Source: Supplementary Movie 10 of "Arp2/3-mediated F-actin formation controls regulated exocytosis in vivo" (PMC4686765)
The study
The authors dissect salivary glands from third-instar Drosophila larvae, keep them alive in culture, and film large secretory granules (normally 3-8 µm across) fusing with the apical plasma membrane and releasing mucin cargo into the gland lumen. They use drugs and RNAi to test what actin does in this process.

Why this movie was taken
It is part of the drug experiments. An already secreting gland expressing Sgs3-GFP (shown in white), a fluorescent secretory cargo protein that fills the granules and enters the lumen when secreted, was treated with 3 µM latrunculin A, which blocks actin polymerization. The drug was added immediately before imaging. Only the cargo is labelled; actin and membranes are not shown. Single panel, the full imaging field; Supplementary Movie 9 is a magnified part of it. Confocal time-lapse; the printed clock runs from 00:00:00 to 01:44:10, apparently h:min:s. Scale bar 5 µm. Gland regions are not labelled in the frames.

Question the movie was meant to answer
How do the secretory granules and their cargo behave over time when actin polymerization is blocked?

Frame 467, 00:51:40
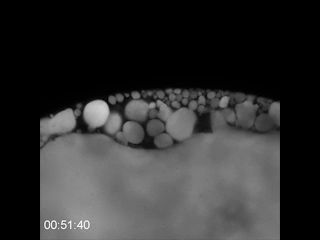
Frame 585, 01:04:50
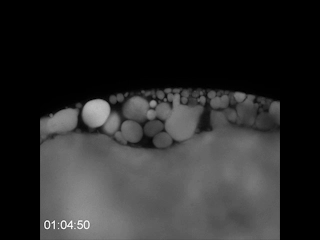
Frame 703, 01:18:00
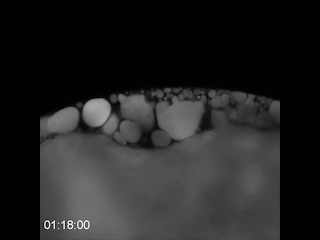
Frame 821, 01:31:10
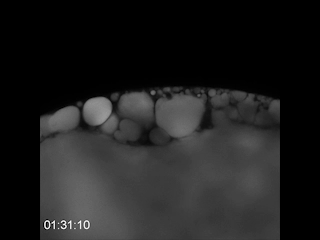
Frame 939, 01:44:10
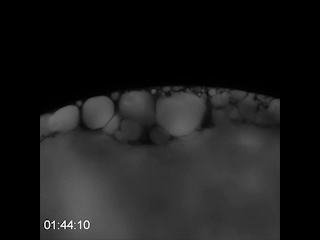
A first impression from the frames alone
A compartment that stayed concentrated for about an hour dilutes in one step and swells without collapsing. Frames: between 1:32 and 1:35 this body loses about 30% of its Sgs3-GFP signal while its diameter grows by about a tenth. It then holds its size and brightness relative to its neighbours to the end, and the rim against its visible neighbour stays intact. Bleaching cannot dim one body this fast. Inference: cargo is conserved and diluted, either by sudden water or ion entry through a late pore that hydrates the mucin, or by fusion with a cargo-poor compartment out of plane. If hydration is the cause, pore opening without actin drives swelling instead of release, and an osmotic step is separable from expulsion.

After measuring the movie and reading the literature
Stalled cargo compartment suddenly swells and dims
In one fly salivary gland with actin blocked, one giant cargo-filled compartment that had stayed unusually bright for about an hour dimmed by about 30% and widened by about a tenth within minutes, which fits the same cargo taking up water, although a merger out of view cannot be ruled out.

What cannot be tested comes first. This movie has no z-stack, membrane label or pore tracer, so neither a pore nor a merger out of plane was tested, and the event is one compartment in one recording.

The change itself is real. A giant compartment that had been bright since about 33 min begins to dim between frames 843 and 845 (01:33:30), settles at 0.705 of its level relative to a neighbour, and widens from 28.7 to about 32 px. Neighbours show no jump in brightness or sharpness, and the gap to the adjacent compartment survives although it is pushed outward. Bleaching, focus and splicing do not account for it.

If the body is a sphere, total signal is unchanged within about 10-20%: 0.98-1.10 with a bleaching reference and no background, down to about 0.80 with no bleaching correction and a high background. 'Conserved' is therefore a rough statement. Dimming (28 s) also outruns in-plane growth (68 s), with a dip to 0.88, as expected of swelling along z first or of mixing followed by rounding.

Dilution by water is favoured. The drop is uniform to 1% SD in the first interval, while three visible in-plane mergers kept contrast for 20 s to minutes. A hidden partner would need to be almost free of cargo. A merger along z is still possible.

Swelling with dimming is ordinary here: it follows a flash in 5 of 5 single granules measured, three in this movie and one each in Arp2 and WASp knockdown. The comparison has a limit: only 1 of those 5 conserves total signal within 10%; the other four rise to 1.27-1.44. The source paper attributes swelling to mucin hydration and plots it, control granules reaching about 1.4-fold; a later paper gives 27% area and 47% volume. The step here is 1.24-1.26-fold in area.

What remains new is timing: one old giant swells without a flash about an hour after it was first bright, and I found this in none of the five other movies opened, where only top detector hits were viewed. Fig. 3 uses this recording only to 15 min, and Supplementary Figs 4-6 do not show the event. The first reader's wider idea, that without actin fused granules swell instead of releasing, is essentially the paper's; a late pore and a separable osmotic step are inferences. I rate it a new case of a known process.

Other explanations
1. Fusion with a cargo-poor compartment out of plane (0.22). For: dimming before in-plane rounding is what mixing then rounding would give; a late weak gradient appears. Against: the balance needs a partner of about 0.4 V with little or no cargo; typical dim granules (about 0.35-0.45 of the body's signal) would give 1.15 or more, above every estimate (0.80-1.10); partners in the flash mergers viewed brightened as they joined. Not excluded. 
2. Cargo exchange with the lumen or a hydrated giant through a pore (0.08). For: final level equals the largest giant (88.5 and 87.9 at frame 875); up to about 20% cargo loss fits some corrections. Against: no front, and the body stays well above the lumen (52.7). 
3. pH quenching alone (0.03). For: signal here depends on state, shown by flashes at nearly constant size. Against: does not explain growth. 
4. Focus or stage shift (0.02). Against: no jump in neighbours' sharpness or brightness; the edge moves outward and displaces a neighbour. 
5. Bleaching, scaling or splice (<0.01). Against: no global step.

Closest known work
Nearest: PMC10501449 (Biton et al. 2023, opened, passages only). Same gland, glue-GFP; fusion onset defined by swelling and rounding, one 3D-segmented example +27% area and +47% volume with focus movement argued against; pores arrest narrow under CK666. Same: size of swelling, and swelling before release. Differs: single granules of about 5 µm, at fusion. 
PMC4686765 (source, opened, passages and figures): same recording; fused granules swell, attributed to hydration, and size is plotted after fusion (Supp. Fig. 6b). 
PMC10038153 (Swip-1, opened, passages only): delayed expulsion; nothing on delayed swelling in what was returned. 
PMC9813115 (Rab26, abstract only): glue granules acidify on maturation, a lead for reading flashes as loss of GFP quenching. Surfactant papers found in a check were not opened. 
Left as new: the timing, one flashless swelling step in an old giant about an hour after it was first bright.

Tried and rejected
Step-dimming detector: the event was the largest isolated compartment found in the main movie (628 px); other large hits were lumen haze, small ones mergers, focus changes or fading after a flash. No flashless giant step among the top hits in s13, s20, s24, s26. The bright body at frame 1 was rejected as a second case: gradual fading, partly out of focus, then a visible merger. A strong dilution front was sought and not found. I first took the Arp2 and WASp granules as both conserving cargo; the re-measurement gives 1.06 and 1.44, so that was withdrawn. The dextran Movie 6 was not opened: the five-movie limit was used.

